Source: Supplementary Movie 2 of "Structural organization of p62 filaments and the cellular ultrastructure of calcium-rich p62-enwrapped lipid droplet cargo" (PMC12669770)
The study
The authors examine how full-length human p62 assembles into filaments, how its partners LC3b and poly-ubiquitin interact with those filaments, and how p62 is organised in cells.

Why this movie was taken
It is one of four movies of purified proteins in solution above a cover slip; there are no cells. p62 filaments, made from protein expressed in E. coli, carry several Cy5 dyes on lysines. LC3b is fused to cyan fluorescent protein (CFP-LC3b) and mixed with them 1:1 at a few nM. Imaging is by TIRF microscopy, which excites fluorescence close to the glass. The red laser (639 nm) shows Cy5, i.e. p62; the blue laser (488 nm) shows CFP, i.e. LC3b. It is a single greyscale panel, and the laser is switched midway through. The paper disagrees on the order: the Methods say blue to red, the movie legend says red to blue. 200 frames, 100 ms exposure (10 frames per second), about 20 s. Scale bar 1 µm.

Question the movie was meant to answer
Is there signal from LC3b at the same place as signal from a p62 filament?

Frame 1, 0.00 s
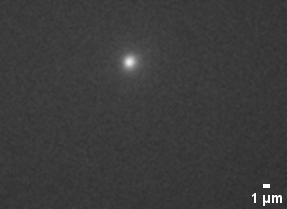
P62 is a selective-autophagy receptor that links ubiquitin-tagged cargo to the growing autophagosome membrane. From other work, its N-terminal PB1 domains stack into filaments, its LIR motif binds LC3, and its C-terminal UBA domain binds ubiquitin. Each single LIR-LC3B contact is weak, about 4 µM (PMC8762078). In bead experiments, stacking lets p62 cling to surfaces crowded with LC3B, but it does not strengthen binding of free LC3B, which leaves again readily (PMC4684078). Soluble LC3b at a few nM should therefore fill few of a filament's many sites, unless something else tightens the contact. Here the system is reduced to Cy5-labelled p62 filaments and soluble CFP-LC3b, with no membrane or cargo. Switching lasers will ask whether both proteins occupy the same place.

At the start, one bright, isolated particle sits close enough to the glass to be excited, while the surrounding solution gives only an even, dim background. A single particle this bright probably carries many fluorophores, as a multi-dye p62 filament would, or a filament loaded with many LC3b molecules. It looks round, with no long axis, so a filament's shape is not resolved; its apparent width of well over 1 µm probably includes blur, and a cluster or a freely tumbling filament is also possible. Because the laser order is disputed, this frame alone cannot say whether p62 or LC3b is glowing, and binding is still untested.

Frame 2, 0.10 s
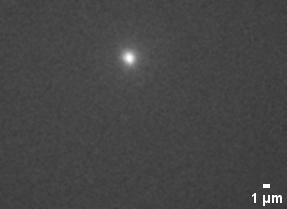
The particle is probably diffusing freely in the solution rather than being stuck to the glass: in one 0.1 s exposure it has moved about 0.6 µm, roughly half its apparent width. A single step of this size is compatible with Brownian motion of an assembly a few hundred nanometres across, as a short p62 filament might be, and much slower than a lone protein, which would smear out within one exposure. Flow or stage drift remains possible, since there is no second particle to compare with.

The particle also looks brighter, but this is probably the illumination reaching full strength and not a change in the assembly. The surrounding solution brightened at least as much, and a companion movie of p62 filaments without LC3b also starts with one dim frame. There is therefore no sign of more LC3b binding, and no need for movement toward the glass, although a small one or a turn could be hidden. The particle stays in one piece, but which protein is glowing is still unknown.

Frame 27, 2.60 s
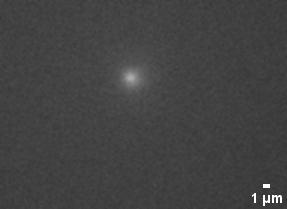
The particle is diffusing in three dimensions as one lasting assembly. It wandered about 2.7 µm net in 2.5 s, with uneven steps that partly doubled back after 1.8 s, so the steady flow or drift I left open is now less likely. These few steps give a rough diffusion coefficient of 0.7 µm²/s, as expected for an object several hundred nanometres across, compatible with a p62 filament or small cluster.

Its signal dimmed and spread by 0.9 s, became compact and brightest at 1.8 s, then faded again, while the background stayed nearly even. Such reversals fit movement toward and away from the glass and focal plane, perhaps with tumbling; bleaching or LC3b loss alone could not explain the recovery. Because it remains visible while blurred, excitation probably reaches beyond a thin evanescent layer.

No clear laser switch is evident, so the glowing protein remains unidentified and co-localisation untested.

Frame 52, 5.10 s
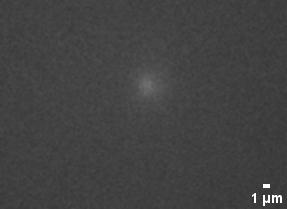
The assembly probably drifted away from the focal plane by diffusion while staying in one piece. It kept a compact, bright core until about 3.8 s, then dimmed and broadened over the next second or so, leaving a faint, diffuse spot with a single centre. Bleaching, or LC3b release if CFP is the glowing dye, could lower the signal but would not by itself widen the spot, though either may contribute. Loosening of the assembly could do both, but the earlier fade that reversed makes a change in height the simpler reading.

Sideways, the particle moved about 2.5 µm net in 2.5 s, with changes of direction and a near pause at the end. These steps suggest roughly 0.4 µm²/s, which agrees with the earlier estimate given so few steps, so the assembly's size probably did not change much.

The fade was gradual and the background stayed even, so nothing marks a laser switch; p62–LC3b co-localisation remains untested.

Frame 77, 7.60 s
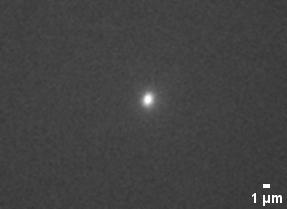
The assembly has probably diffused back into focus, which strengthens the change-in-height reading of the earlier fade. It gradually brightened and tightened from a diffuse spot until about 6.4 s, peaked at 6.8-7.2 s, then dimmed slightly. Bleaching, irreversible loosening or lasting LC3b loss cannot be the main cause, because the signal recovered.

The assembly also shows signs of an extended shape. At 6.8 s it appears about 2 µm long and 1 µm wide, with two touching lobes; it then looks rounder, and finally slightly elongated along a different direction. A p62 filament or elongated cluster turning in solution would do this, although two joined pieces, or movement during the exposure, could also produce the lobes. Display saturation hides its true length, so the earlier round appearance does not argue against a filament.

Its sideways steps again suggest roughly 0.7 µm²/s. The background stays even, so no laser switch is evident and LC3b binding remains untested.

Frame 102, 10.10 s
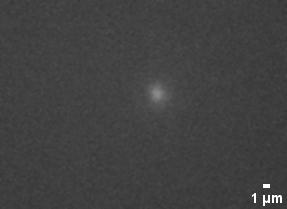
The assembly is still diffusing freely and has probably moved away from the focal plane again, partly returned, then begun to leave. It dimmed and broadened to its faintest at 8.8 s, recovered partly by 9.7 s, and is weaker again now. That partial recovery argues against bleaching or steady LC3b loss as the only cause, although either could contribute to its failure to regain its former brightness.

The largest loss came within 0.4 s of 7.6 s. A laser switch there cannot be excluded, but the background barely changed and the spot widened and kept fading, which fits a change in height better. The glowing protein therefore remains unidentified and p62–LC3b co-localisation untested.

The assembly moved only about 1.5 µm net, doubling back on the way, and its steps again give roughly 0.6 µm²/s. This suggests that it has not fallen apart or grown substantially. Its slight changes in outline are too blurred to strengthen the case for a turning filament.

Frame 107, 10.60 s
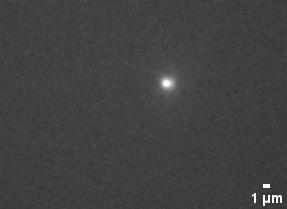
The assembly has probably diffused back to the focal plane, reversing the departure I thought was beginning at 10.1 s. It stayed faint at 10.2 s, then brightened and tightened over three successive frames to a compact, saturated core at 10.5 s. New CFP-LC3b binding could add light but would not by itself narrow the spot. The return is not quite complete: compared with equally sharp moments in the first two seconds, the assembly now gives roughly 20% less light in total. Modest bleaching is the simplest reason, but loss of some labelled protein, or a different height at similar sharpness, would look the same.

Its steps again suggest about 0.6 µm²/s. They mostly point the same way, giving about 2 µm net in 0.5 s, which is a long but plausible run for Brownian motion; a brief flow could contribute. The slight lopsidedness at 10.6 s may be turning, or movement during the exposure.

The gradual rise against an even background does not look like a laser switch, although one could be hidden within it. p62–LC3b co-localisation remains unshown.

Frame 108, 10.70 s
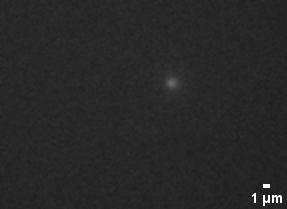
The lasers have probably begun to switch, and the same assembly still glows, which would be the first hint that p62 and LC3b travel together. Within one 0.1 s frame, the background fell sharply across the whole field as the spot lost most of its brightness. Diffusion away from the glass, bleaching or LC3b release would not darken the surrounding solution so abruptly. The spot also stays fairly compact, unlike the earlier out-of-focus fades, although some change in height could add to the dimming.

The assembly moved about 0.7 µm, an ordinary step for its earlier diffusion, so this is almost certainly the same object and not a new arrival.

Co-localisation is not yet secure. This exposure may contain only leftover light from the first laser during the changeover, and with the order disputed, I cannot assign either signal. Blue light could also weakly excite Cy5 on p62, mimicking CFP-LC3b, so the lower brightness does not measure how much LC3b is bound.

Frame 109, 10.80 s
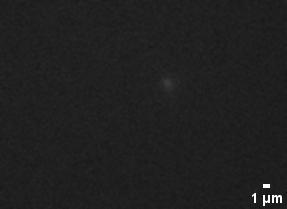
The assembly still glows faintly and is clearly the same object, having taken another ordinary diffusive step of about 0.6 µm, but the signal at 10.7 s now looks like weaker evidence that p62 and LC3b travel together. The spot lost more than half of its remaining brightness above background, while the background across the whole field fell slightly again. This two-step drop suggests that the previous exposure caught the first laser partway through shutting off, so much of its light probably came from the protein already being imaged.

What remains could be the second fluorophore excited by the new laser, weak cross-excitation of the first, or the last of the first laser's light. The spot is slightly broader and uneven, so movement out of focus may also contribute. Neither the dimming nor the residual glow measures LC3b binding or release. A spot that persists and keeps diffusing under steady new illumination would be a stronger test.

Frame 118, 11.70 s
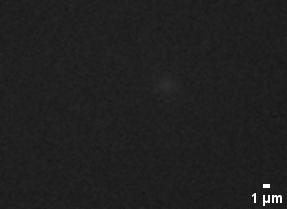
The same assembly keeps glowing under what now looks like steady new illumination, which strengthens the hint that p62 and LC3b travel together. The background has stayed at its low level for 0.9 s, so leftover light from the switching laser is no longer a likely source. The spot wandered and doubled back, ending only about 0.3 µm from where it began; its steps suggest roughly 0.4 µm²/s, within the earlier range, so the assembly probably has not fallen apart.

It was compact until 11.0 s, then became fainter and broader, as expected if it diffused out of focus; bleaching or LC3b release could add to the dimming but would not by itself widen it.

A bright signal followed by a weak one fits the legend's red-to-blue order: multi-dye Cy5-p62 first, then CFP-LC3b, which 488 nm excites poorly. That assignment is tentative, and without an LC3b-free control, weak blue excitation of Cy5 could still mimic bound LC3b.

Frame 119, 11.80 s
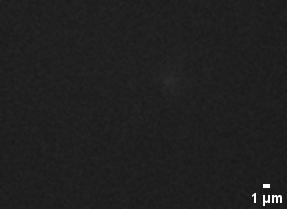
The assembly is still present but nearly lost in the noise, most likely because it is continuing to diffuse out of focus. Its glow weakened again over this 0.1 s, while the surrounding solution stayed equally dark, so another change in illumination is unlikely. The remaining signal lies roughly 0.5 µm from its last position, an ordinary step for this object, although so faint a spot cannot be located precisely.

The fade cannot be read as LC3b leaving p62. Bleaching or release of CFP-LC3b could contribute, but one frame this close to the noise cannot separate them from a change in height. If height is the cause, the spot should brighten and tighten again as it did under the first laser; a recovery would also argue against irreversible bleaching. The hint of p62–LC3b co-localisation is therefore neither stronger nor weaker than at 11.7 s.

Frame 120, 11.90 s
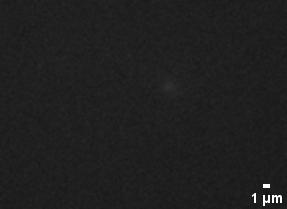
The assembly is still in the illuminated layer and still glowing, so it has not been lost or gone fully dark. Its spot is perhaps slightly clearer and tighter than 0.1 s ago, as a small move back toward focus would produce. The gain is no larger than the frame-to-frame noise, though, so I would not yet call it the recovery that would argue against bleaching or CFP-LC3b release.

The assembly moved roughly 0.6 µm, an ordinary diffusive step for this object, while the surrounding solution stayed equally dark. The continuity of its path makes it very likely the same particle seen before the laser switch. That keeps the hint of p62–LC3b co-localisation alive, but weak blue excitation of Cy5 could still give a glow this faint, so binding is no more secure than before.

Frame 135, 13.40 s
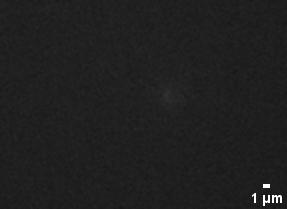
The assembly has diffused back toward focus and then away again, giving the recovery I was waiting for under the new illumination. Its glow strengthened and tightened to a compact, slightly elongated core at 12.6 s, then faded and broadened into the faint patch now visible, while the surrounding solution stayed equally dark. Irreversible bleaching or lasting CFP-LC3b release therefore cannot be the main cause of the earlier fade at 11.8 s, though new LC3b binding could have added to the rise. The elongation could be a turning filament, or movement during the exposure.

Its steps again suggest roughly 0.7 µm²/s, much as before the switch, so an assembly of similar size has lasted. The second signal has now followed this mobile object for over 2 s, which makes it a lasting property of the assembly. That strengthens the case for p62–LC3b co-localisation, but under the legend's order, Cy5 weakly excited by blue light would travel with p62 just as faithfully.

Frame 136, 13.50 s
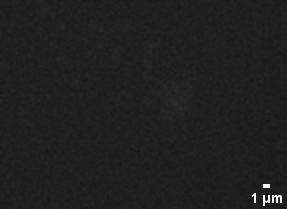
The assembly is probably still moving out of focus, since its glow has weakened slightly and spread into a broad, uneven patch a few micrometres across, while the surrounding solution stays equally dark. The patch is far wider than the compact core at 12.6 s. Bleaching or CFP-LC3b release could take away light but would not by themselves spread it. The brighter grains inside the patch are no stronger than the noise, so they do not show the assembly breaking up or reveal a filament's shape.

The patch's brightest part has shifted by roughly 1 µm, about twice a typical step. With so diffuse a spot, much of that could be error in locating its centre, so it is not good evidence of flow or faster diffusion.

The second signal still accompanies the assembly, but the fade says nothing new about p62–LC3b binding, and weak blue excitation of Cy5 remains possible.

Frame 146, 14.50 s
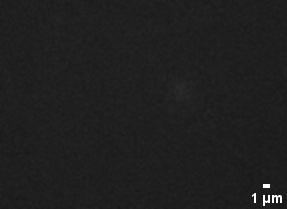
The assembly has stayed within the excited layer, probably hovering away from the focal plane, so the departure I described at 13.5 s did not continue. Its faint glow weakened to near the noise by 13.8 s, was slightly clearer and tighter at 14.0 s, then wavered without regaining the compact core of 12.6 s. These small changes cannot reveal LC3b binding or release. The assembly moved about 1.6 µm net, much of it after 14.3 s, which is ordinary for its earlier diffusion and gives no sign that it has come apart.

The second signal has now accompanied it for nearly 4 s. If this is CFP-LC3b, some stays bound or is replaced as it leaves. Since free LC3B dissociates readily from p62 in bead experiments, stacked or not (PMC4684078), replacement from solution or rebinding to neighbouring LIRs would probably be needed to hold the signal for long. Persistent Cy5 cross-excitation remains equally compatible.

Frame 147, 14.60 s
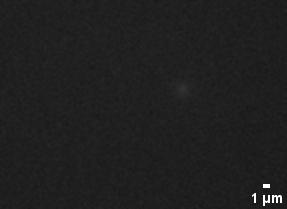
The assembly has probably begun to diffuse back toward the focal plane. Over this 0.1 s its glow became brighter and gathered into a smoother spot with a single centre, while the surrounding solution stayed equally dark, so a change in laser power is unlikely. New CFP-LC3b binding could add light, but at a few nM, enough arrivals to brighten the whole assembly within 0.1 s would be surprising, and binding would not by itself sharpen the spot. The gain is modest and rests on one frame, so later frames need to confirm it. The spot is still well short of the compact core at 12.6 s.

The assembly moved only about 0.4 µm, an ordinary step for this object, which leaves little doubt that it is the same particle. The second signal still travels with it, but Cy5 on p62, weakly excited by blue light, would brighten in just the same way, so the case for LC3b binding is unchanged.

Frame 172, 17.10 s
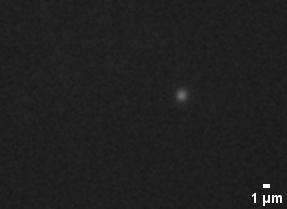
The assembly diffused back into focus and probably crossed the focal plane for the first time, ending on its other side. At 14.6 s its light still spread into a wide, soft halo, as in every earlier fade. By 15.0 s its glow was compact and about four times brighter at the core than at 12.6 s, and as it broadened moderately through 16.7 s it had a sharper edge and little halo. Its total light also rose, to about half as much again as at similar sharpness just after the laser switch, and then held. If this side is nearer the glass, stronger excitation explains the rise. A filament in a companion movie of p62 without LC3b shows both kinds of blur, so LC3b binding is not needed, though it cannot be excluded.

The assembly was stretched along a diagonal at 15.0 s, and its long axis had swung by roughly 40° by 15.4 s. Typical diffusion during one exposure would stretch it only a little. A turning p62 filament fits well, though an elongated cluster or optical distortion near focus remains possible.

Its steps are within the earlier range, so it has probably stayed intact. The second signal has followed it for over 6 s. If this is CFP-LC3b, it may be spread along much of the filament, but weakly excited Cy5 would trace the same shape.

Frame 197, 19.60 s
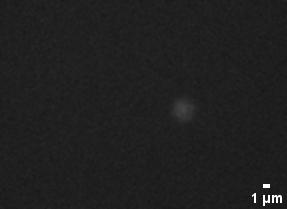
The assembly diffused briefly into sharper focus, then away again, and it still carries the second signal almost 9 s after the laser switch. It tightened by 17.5 s into a bright core stretched along a diagonal, again consistent with an elongated p62 filament turning. However, the stretch shows mainly near best focus, so optical distortion remains possible.

The glow then dimmed and broadened into a sharp-edged disc, more than 3 µm across at 18.9 s, around a faint central spot. Its total light did not fall and even rose slightly, so the dimming is spreading by defocus, not net loss of LC3b or bleaching. The same edge as after 15 s suggests that it has moved further to that side of the focal plane, probably toward the glass. It has since tightened slightly. Its steps suggest roughly 0.7 µm²/s, so it has probably stayed intact.

Near the movie's end, the answer is a qualified yes: if the legend's red-to-blue order holds, signal in the LC3b channel travels with this one p62 assembly. CFP-LC3b held at a steady level by binding and rebinding could explain this persistence, although a micromolar LIR contact should fill few sites at a few nM. An LC3b-free filament under blue light is still needed to rule out Cy5 cross-excitation.

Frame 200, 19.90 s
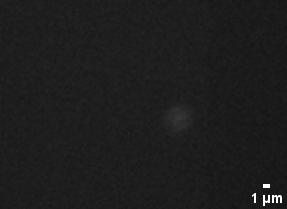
The assembly has probably drifted further from the focal plane, so the slight tightening noted at 19.6 s did not continue. Its glow weakened and widened over three frames, from roughly 3 µm to nearer 4 µm across, keeping a single centre. Loss of CFP-LC3b or bleaching would not by themselves widen it. The surrounding solution also looks marginally darker in the last frame, so slightly weaker illumination may add to the dimming.

The assembly moved about 1.4 µm net in 0.3 s, zigzagging in steps of nearly 1 µm. These are longer than its usual 0.5 µm, but three steps of a blurred spot cannot show that it has become smaller or faster.

The movie therefore ends with the second signal still following the same assembly about 9 s after the switch. That supports lasting p62–LC3b co-localisation in this one particle under the legend's order, while Cy5 cross-excitation remains unexcluded.

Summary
P62 is an autophagy receptor. From other work, its PB1 domains stack into filaments displaying many LIR motifs, each binding LC3B weakly. Here one bright assembly diffused in solution, with no membrane or cargo. From 0 to 10.6 s it wandered at roughly 0.4-0.7 µm²/s, and its glow repeatedly faded and widened, then recovered, as expected for movement in and out of focus. At equally sharp moments it lost about 20% of its light over this period, probably by modest bleaching. At 10.7-10.8 s the assembly and solution dimmed together, by the same fraction, which marks the laser switch. The assembly then kept glowing at about one seventh of its earlier light: near the noise at 11.8 s and partly recovered at 12.6 s. Around 15 s it probably crossed the focal plane: its soft halo gave way to a sharp-edged spot, its core was about four times brighter than at 12.6 s, and its total light rose. That light did not fall again, although the spot spread to about 3 µm by the end. Its mobility stayed similar, so it probably remained intact. CFP-LC3b on the p62 assembly would explain the second signal, if the legend's red-to-blue order holds.

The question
Partly: the movie supports a qualified yes. One assembly glowed under both illuminations. Its path is continuous across the switch (10.6, 10.7 and 10.8 s), and the second signal followed it until 19.9 s, with recoveries at 12.6, 15.0 and 17.5 s that leftover light from the first laser cannot explain. The two channels were recorded one after the other, so co-localisation rests on tracking. The disputed order leaves the assignment of each signal tentative, and no LC3b-free filament was shown under blue light to exclude Cy5 cross-excitation. The rise at 15 s is not evidence of more LC3b, because total light varies with height too; a filament in the companion p62-only movie shows the same two kinds of blur. One particle cannot show how common binding is, and nothing here shows that it needs the LIR.

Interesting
1. The assembly may be bulkier than a single short filament. Its mobility suggests a compact body about 0.7 µm across; a lone thin rod would need to be several micrometres long, unless drag near the glass slowed it. The companion movie of p62 alone shows similarly mobile objects with two-lobed and curved outlines, so a flexible filament, folded or bundled, is plausible without LC3b. Moderate confidence; electron microscopy and tracking of filaments of known length would test it.

2. The second signal lasts surprisingly well for nanomolar LC3b. With a LIR affinity of about 4 µM (PMC8762078), only about one site in a thousand should be filled at a few nM. In bead experiments, stacking did not strengthen p62's hold on free LC3B, which dissociated readily (PMC4684078). Tighter binding here, CFP pairing or Cy5 cross-excitation could explain it. I am fairly confident of the persistence, not of its cause. LIR mutants, monomeric CFP, CFP alone and LC3b-free filaments would separate these.

3. The assembly shows no visible shedding over 20 s despite strong dilution, suggesting slow subunit loss. Low to moderate confidence: the loss of about 20% under the first laser could include departing subunits as well as bleaching, and the second signal, which held steady after 15 s, may report LC3b and not p62. Surface-held filaments followed for minutes after dilution, at different laser powers and with and without LC3b, would test this.

